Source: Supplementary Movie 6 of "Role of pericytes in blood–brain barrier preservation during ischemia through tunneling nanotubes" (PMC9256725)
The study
The authors co-culture human cells of the blood-brain barrier (brain pericytes, brain endothelial cells and astrocytes), film them live, and ask how the cell types interact, both in normal conditions and after ischemia-like or other stress.

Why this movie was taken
It belongs to the group of Movies 3-7, which describe unstressed pericyte-astrocyte co-cultures within about 24 h of seeding; the exact time after seeding and the matching figure panel are not stated. Primary human brain pericytes were stained with MitoTracker Deep Red (red, mitochondria; the dye depends on membrane potential). Primary human astrocytes were stained separately with CellMask Orange (shown in blue, plasma membrane; over hours the dye is taken up into intracellular vesicles). The two were then mixed and seeded at low density. Single panel, live widefield fluorescence over a grey transmitted-light image. The printed clock (h:min:s) runs from 0 to about 23 min 52 s, roughly 7.7 s per frame. Scale bar 25 µm.

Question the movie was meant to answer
How do the pericyte mitochondria behave over time, and how do the pericytes and astrocytes relate to each other physically?

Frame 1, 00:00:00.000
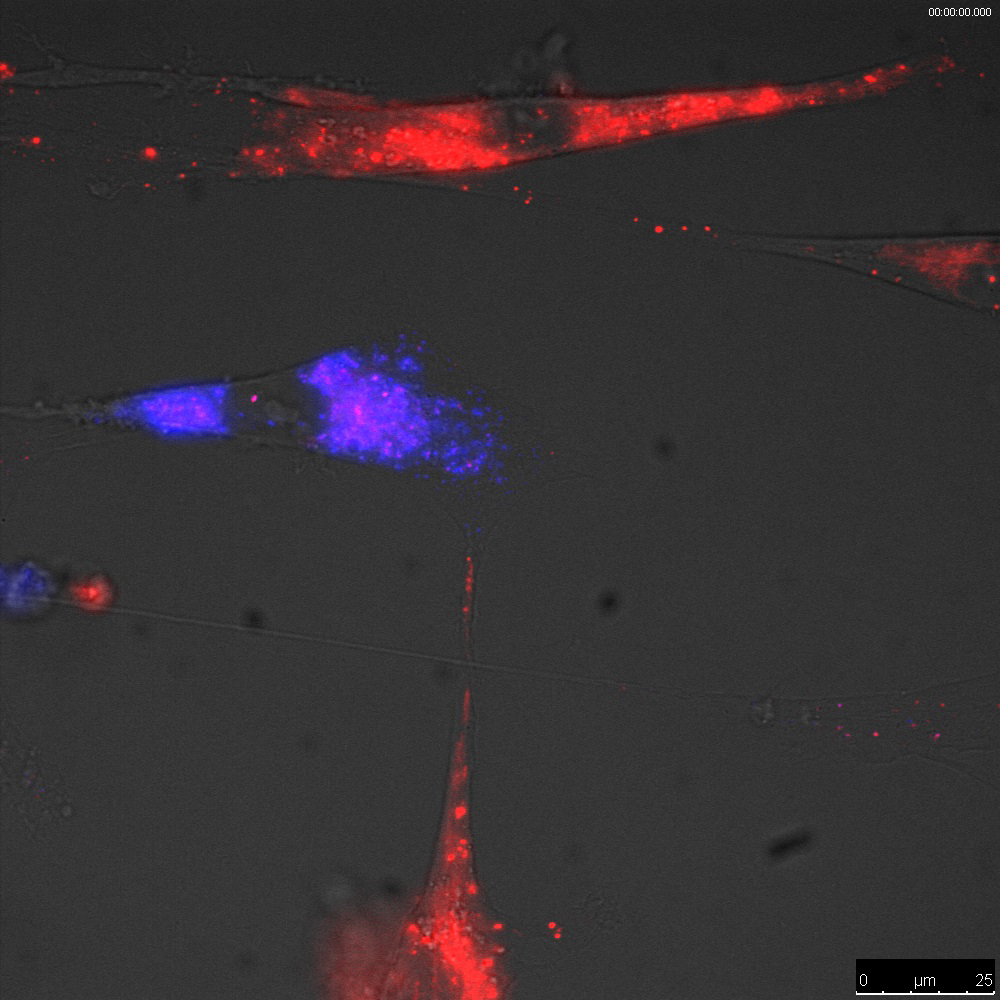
In the neurovascular unit, pericytes sit on capillary walls and astrocyte endfeet cover the vessel, so the two cell types live in close proximity and exchange signals. Here, without vessel or endothelium, each must find the other across bare substrate. Because they were stained separately, MitoTracker should mark mitochondria made by pericytes and CellMask should mark astrocyte membrane; the movie asks whether those mitochondria stay home.

The pericytes are spread and spindle-shaped, with mitochondria packed densely on either side of the nucleus and thinning to separate puncta along the processes, where they probably travel on microtubules. One pericyte extends a narrow, mitochondria-loaded process toward the astrocyte. The astrocyte's thin lamella reaches beyond its vesicles and narrows onto that tip, with CellMask puncta about 5 µm from the nearest mitochondria, so the cells probably already touch, though widefield imaging cannot separate adhesion from overlap. A row of puncta also lies along a faint process between two pericytes.

The astrocyte has endocytosed much of its CellMask, now in vesicles crowding around a dark nucleus and scattered through its lamella. Some of its puncta also carry MitoTracker. They may be pericyte mitochondria acquired before filming or leaked dye in the astrocyte's own organelles; bleed-through is less likely for isolated puncta, since a CellMask-bright rounded body nearby shows almost no MitoTracker signal. Behind the astrocyte's tail, more MitoTracker puncta lie on a thin process whose owner is out of view. A single frame cannot show transfer.

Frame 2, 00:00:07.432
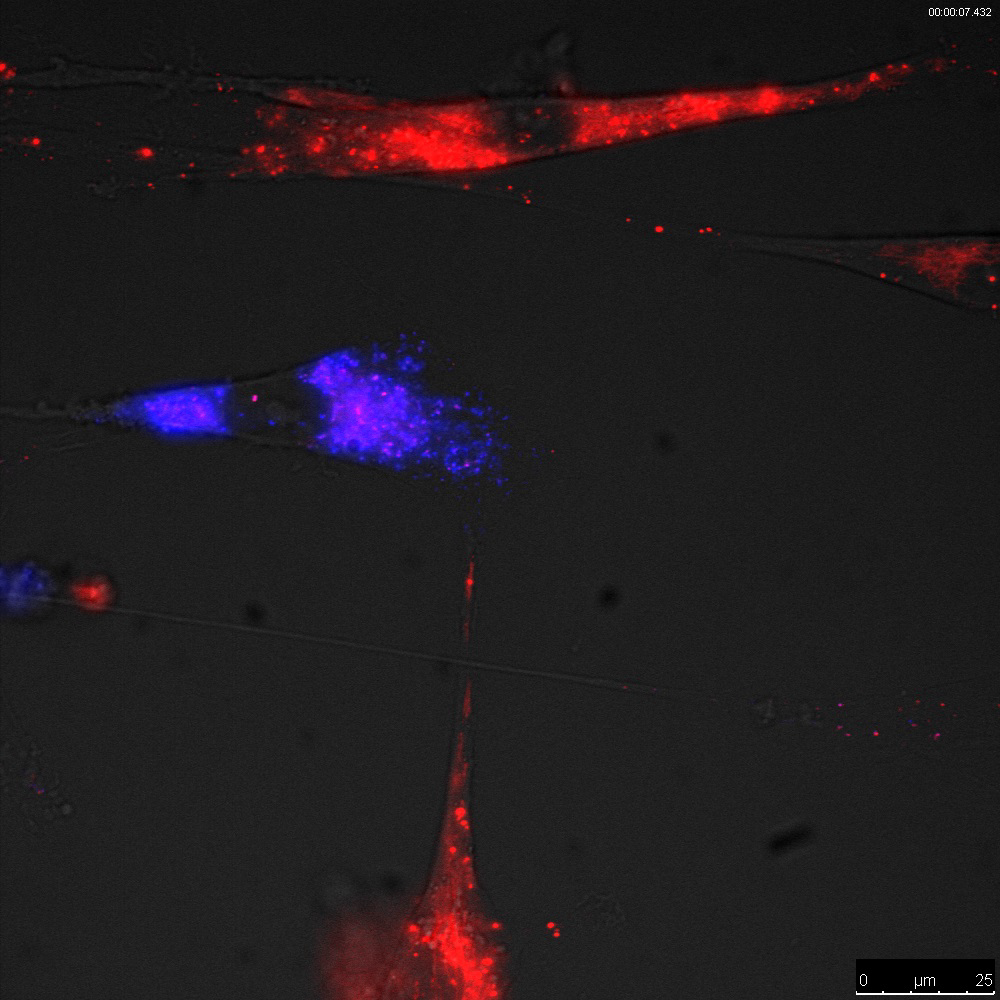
The pericytes are probably shuttling individual mitochondria along microtubules while most of the perinuclear mass stays put. In the thin process between two pericytes, one MitoTracker punctum stays parked while a neighbour appears to move about 3 µm toward the right-hand pericyte and another about 1 µm the other way. If these are the same puncta in both frames, speeds of roughly 0.2-0.4 µm/s in opposite directions fit kinesin and dynein transport better than flow of cytoplasm or drift of the whole field.

In the pericyte process pointing at the astrocyte, the mitochondrial signal has redistributed into a brighter spot near the tip, but none visibly crosses to the astrocyte. The astrocyte's small peripheral vesicles shuffle locally, probably endosomal traffic, while the doubly labelled punctum over its nuclear region barely moves. Seven seconds shows transport within pericytes, not transfer, and leaves that punctum's origin open.

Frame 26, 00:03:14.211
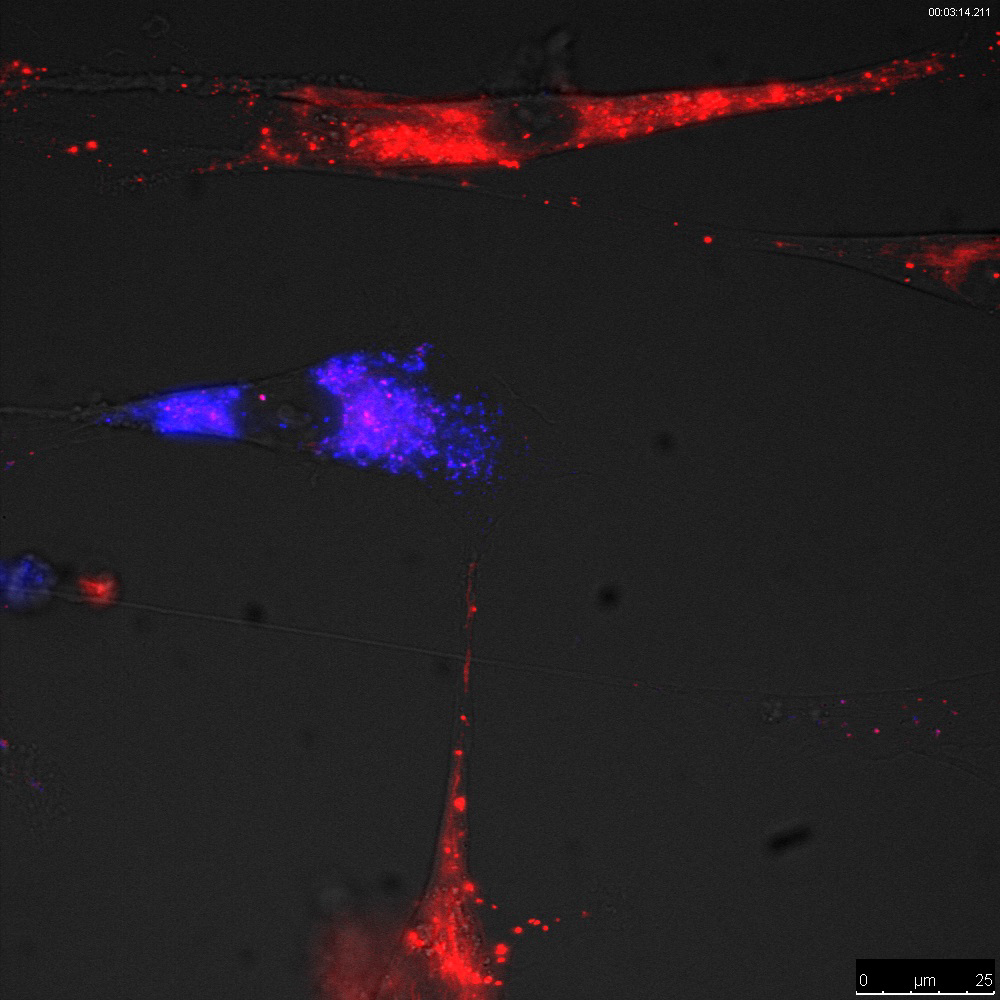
Pericytes are carrying mitochondria outward along their processes, in runs and pauses. In the upper pericyte, a large MitoTracker punctum travels about 10 µm away from the nucleus over roughly two minutes, then nearly stops. The punctum I called parked between the two pericytes was only pausing: it gains about 9 µm toward the right-hand cell. These averages, below 0.1 µm/s, fit microtubule motors interrupted by docking. Beside the lower pericyte's body, puncta now string outward, probably inside a side process too thin to see. In its astrocyte-facing process, a large shaft punctum edges about 2 µm outward and the tip spot disperses, while the cell body stays in place; no crossing is visible.

The astrocyte's nucleus and rear vesicle mass shift about 1-2 µm toward its lamella while nearby debris stays fixed, so its rear is probably being drawn up. The doubly labelled punctum moves with the nucleus, which supports it being in or on the astrocyte but not its pericyte origin. The faint lines between the vesicles and the pericyte tip are the concave free edges of the astrocyte's thin lamella, which converge on that tip. This makes contact likely, though not proof of adhesion.

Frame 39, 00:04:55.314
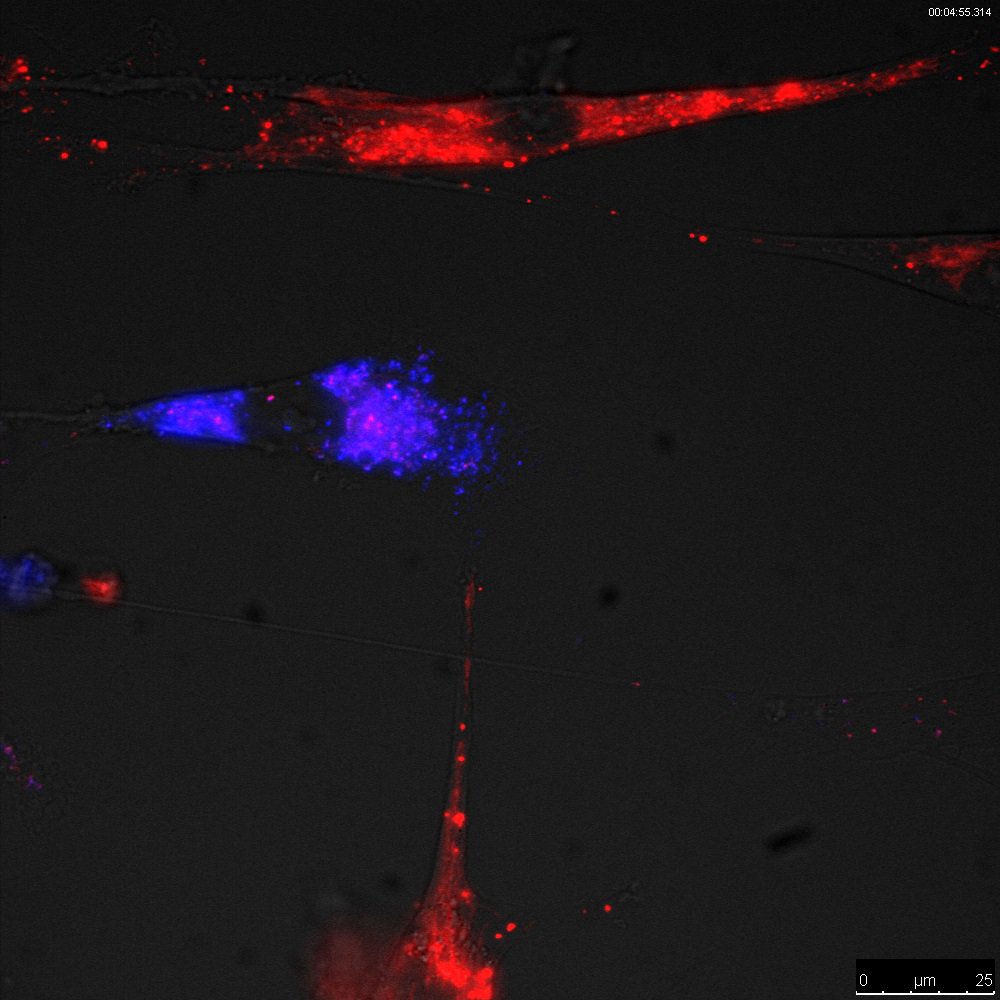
The lower pericyte begins to move its whole body away from the astrocyte. Granules in the cell body, still until now, shift about 2 µm, and the mitochondria along the astrocyte-facing shaft and its tip come back 1-3 µm with them, so most of this is the cell drawing its process along rather than separate motor runs. One tiny MitoTracker punctum now sits beside the tip, perhaps in a filopodium or on shed membrane. In the side process, a mitochondrion runs outward about 7 µm in the last 30 s, roughly 0.2 µm/s, toward a faint ruffled tip that supports a real process there.

Elsewhere, the large puncta I described moving outward now stall or drift back 1-2 µm, so that travel was not a sustained outward trend.

At the astrocyte's rear, a MitoTracker punctum without clear CellMask advances about 8 µm along the thin process behind the tail, toward the astrocyte's vesicles. It makes one quick step, where identity is less certain. This is the first movement of MitoTracker toward the astrocyte, but who owns the process is unknown.

The astrocyte's nucleus and doubly labelled punctum creep another 1 µm forward together. Its lamella, with a few CellMask puncta, still tapers onto the retreating pericyte tip; no mitochondrion crosses there.

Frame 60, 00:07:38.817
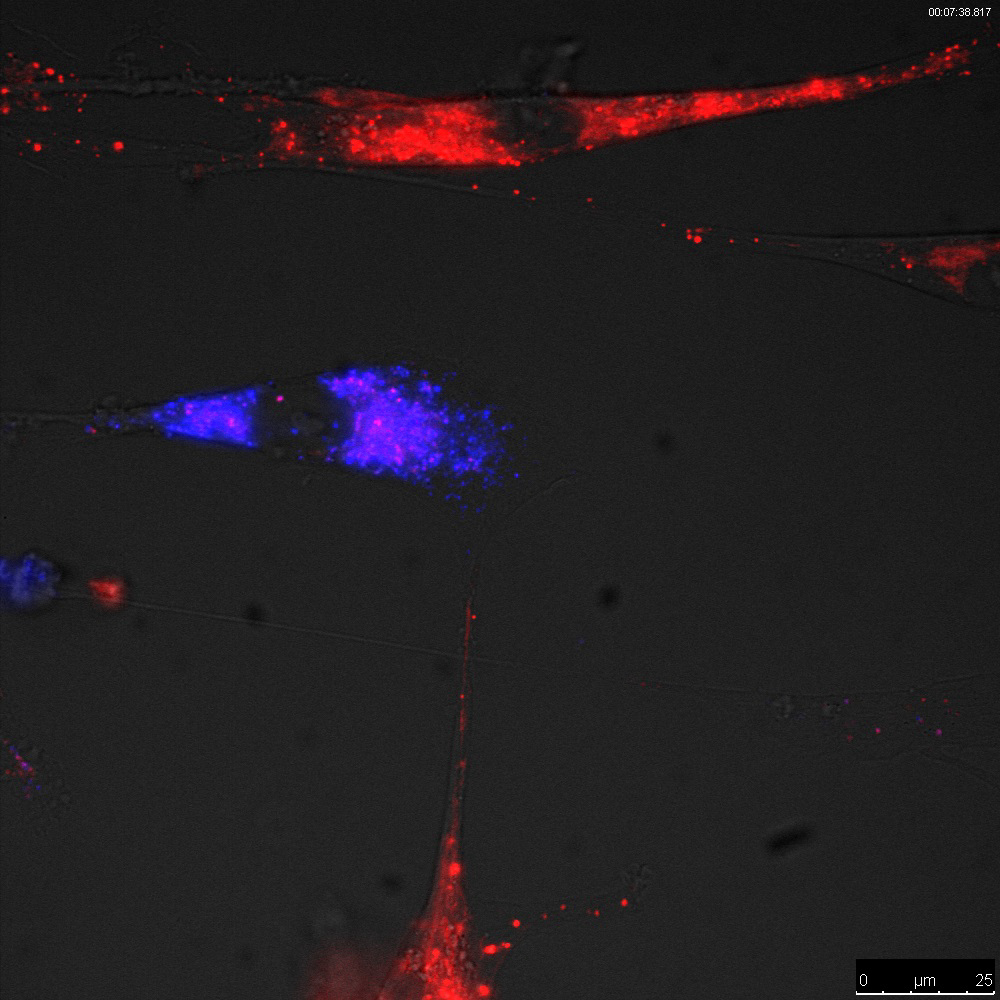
The lower pericyte keeps translocating away from the astrocyte: its body shifts about 4 µm in under three minutes, so the astrocyte-facing process is probably becoming a trailing one. The mitochondrial column at the tip withdraws about 5 µm, and a large punctum in the shaft slides about 9 µm, twice as far as the body, so shaft contraction or motor transport adds to the pull. The small MitoTracker punctum beside the tip moves back with it, arguing against shed membrane left on the substrate. Meanwhile, the side process advances its ruffled tip 2-3 µm and is restocked with a string of mitochondria.

The withdrawing tip leaves a paler strand without visible mitochondria between itself and the astrocyte's lamella. The curved line running from there to one side is the lamella's free edge, stretched like a tent onto the strand.

At the astrocyte's rear, a MitoTracker punctum coming along the thin process reaches the vesicle-rich tail, and one there now sits against a CellMask vesicle. This is the best candidate so far for pericyte material reaching the astrocyte, but it may lie beside the tail, or the process may be the astrocyte's own.

The astrocyte's nucleus and rear vesicles advance another 1-2 µm without frontal gain. In the upper pericyte, mitochondria shift about 5 µm outward along the right process.

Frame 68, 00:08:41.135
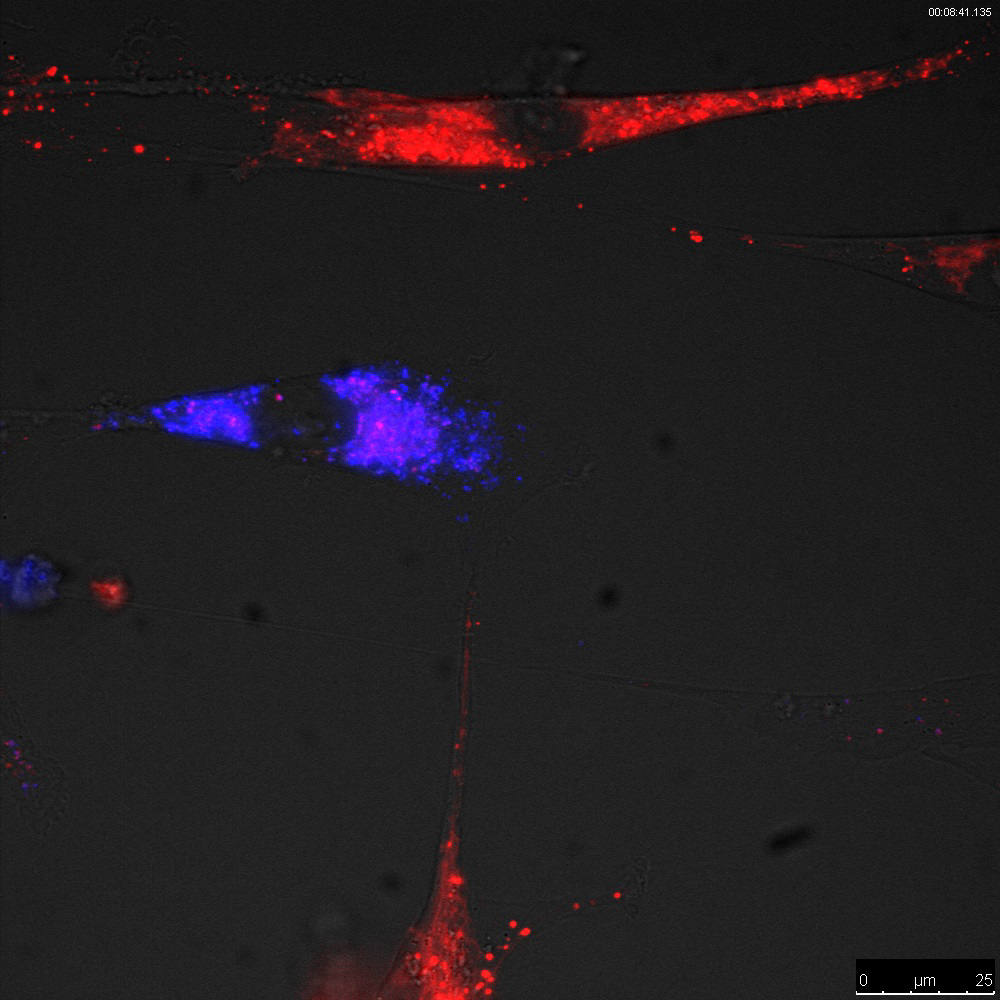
Mitochondria in the thin process between the two pericytes travel both ways on what are probably shared or closely packed microtubule tracks. One small MitoTracker punctum runs about 17 µm toward the right-hand pericyte in 40 s, averaging 0.4 µm/s with quicker stretches near 0.8, while another moves about 15 µm the other way. They meet midway and appear to pass, though a collision and reversal could look the same. The large punctum ahead stays docked.

The lower pericyte's body moves about 1 µm farther from the astrocyte, and the large shaft punctum slips back about 2 µm. Its side process stops advancing, and its string of mitochondria thins as puncta gather near the base. Faint puncta reappear 2 µm beyond the former mitochondrial tip in the astrocyte-facing process.

At the astrocyte's rear, a MitoTracker-only punctum separates from the doubly labelled cluster and runs about 9 µm out along the thin process in 23 s, so traffic there goes both ways and arrival in the tail need not mean uptake.

The astrocyte pauses: its nucleus and doubly labelled punctum barely move. The far corner of its lamella ruffles, so that free edge is active, while its apex still meets the strand from the pericyte tip. No mitochondrion crosses there.

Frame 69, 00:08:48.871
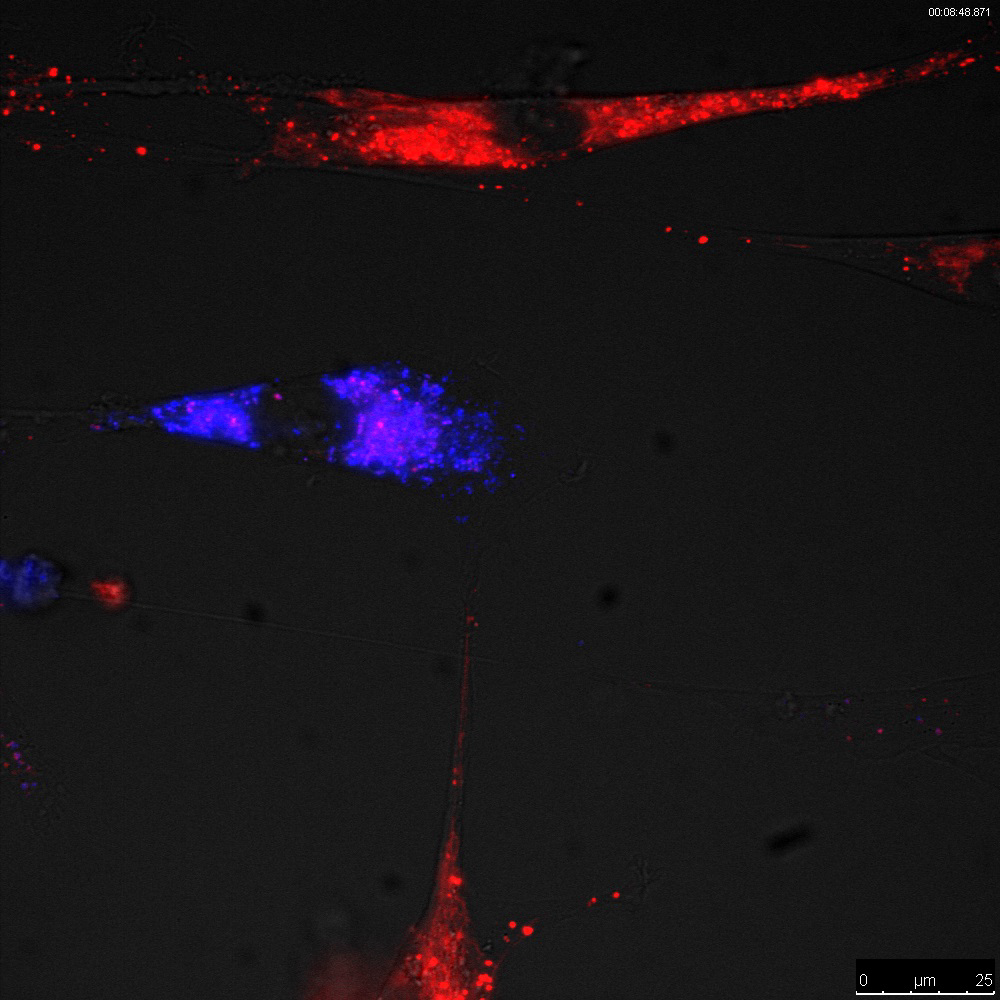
Mitochondria keep moving in the lower pericyte's side process even though the process has stopped extending. A small MitoTracker punctum runs outward about 3 µm, near 0.4 µm/s, and closes on another docked near the tip, while the larger pair at the base barely moves. This mix of one fast runner among stationary neighbours fits intermittent, probably kinesin-driven transport, so supply of the process is not finished despite the thinning I noted.

Between the two pericytes, the large punctum I called docked creeps about 1 µm toward the right-hand cell, while the smaller one behind it backs off about as far. A satellite on the large punctum is no longer distinct; it may have separated, overlapped or fused, which this resolution cannot tell.

The astrocyte stays paused. Its vesicles only shuffle, and nothing crosses at the pericyte strand. The ruffle at the far corner of its lamella changes shape, but weaker transmitted-light contrast makes a fading edge poor evidence of retraction.

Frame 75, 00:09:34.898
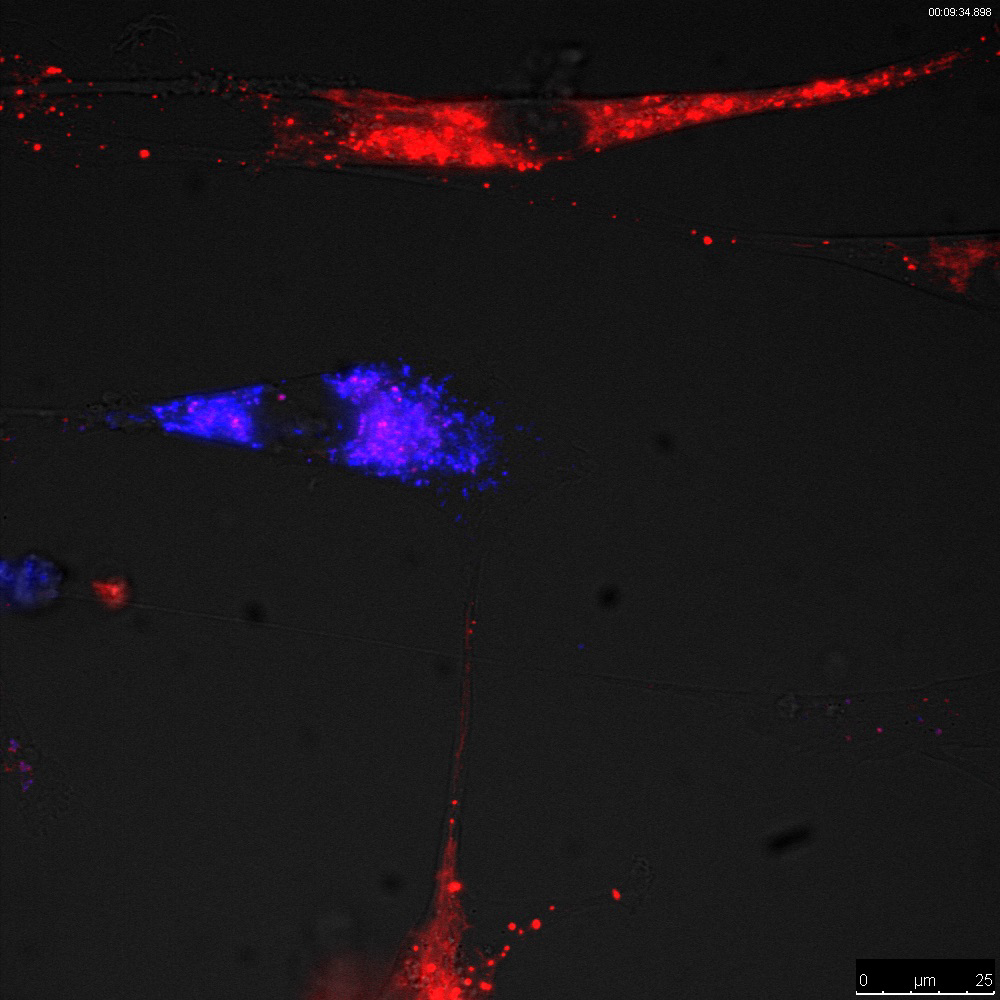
The pericytes keep sorting mitochondria in stop-and-go runs, with no net direction. Between the two pericytes, a small MitoTracker punctum runs about 5 µm toward the upper cell and then parks, while the one trailing the large punctum reverses its earlier backing and catches up by about 4-5 µm. The large punctum barely moves, but a smaller one appears beside it and then ahead, so the lost satellite may have been overlap rather than fusion.

In the lower pericyte's side process, the fast runner merges with or overlaps the docked tip mitochondrion, and others line up from the base. Supply continues although the ruffled tip hardly advances.

The astrocyte-facing process resumes slow withdrawal as the cell body keeps drawing away: its end puncta slip back 1-2 µm, undoing the brief reappearance I noted. A thin strand without visible mitochondria still joins its tip to the apex of the astrocyte's lamella.

Behind the astrocyte, the MitoTracker-only punctum that had run out comes about 7 µm back toward the tail, so it shuttles rather than leaving for good. The astrocyte's nucleus and doubly labelled punctum creep forward just under 1 µm, perhaps ending the pause. Nothing crosses at the strand.

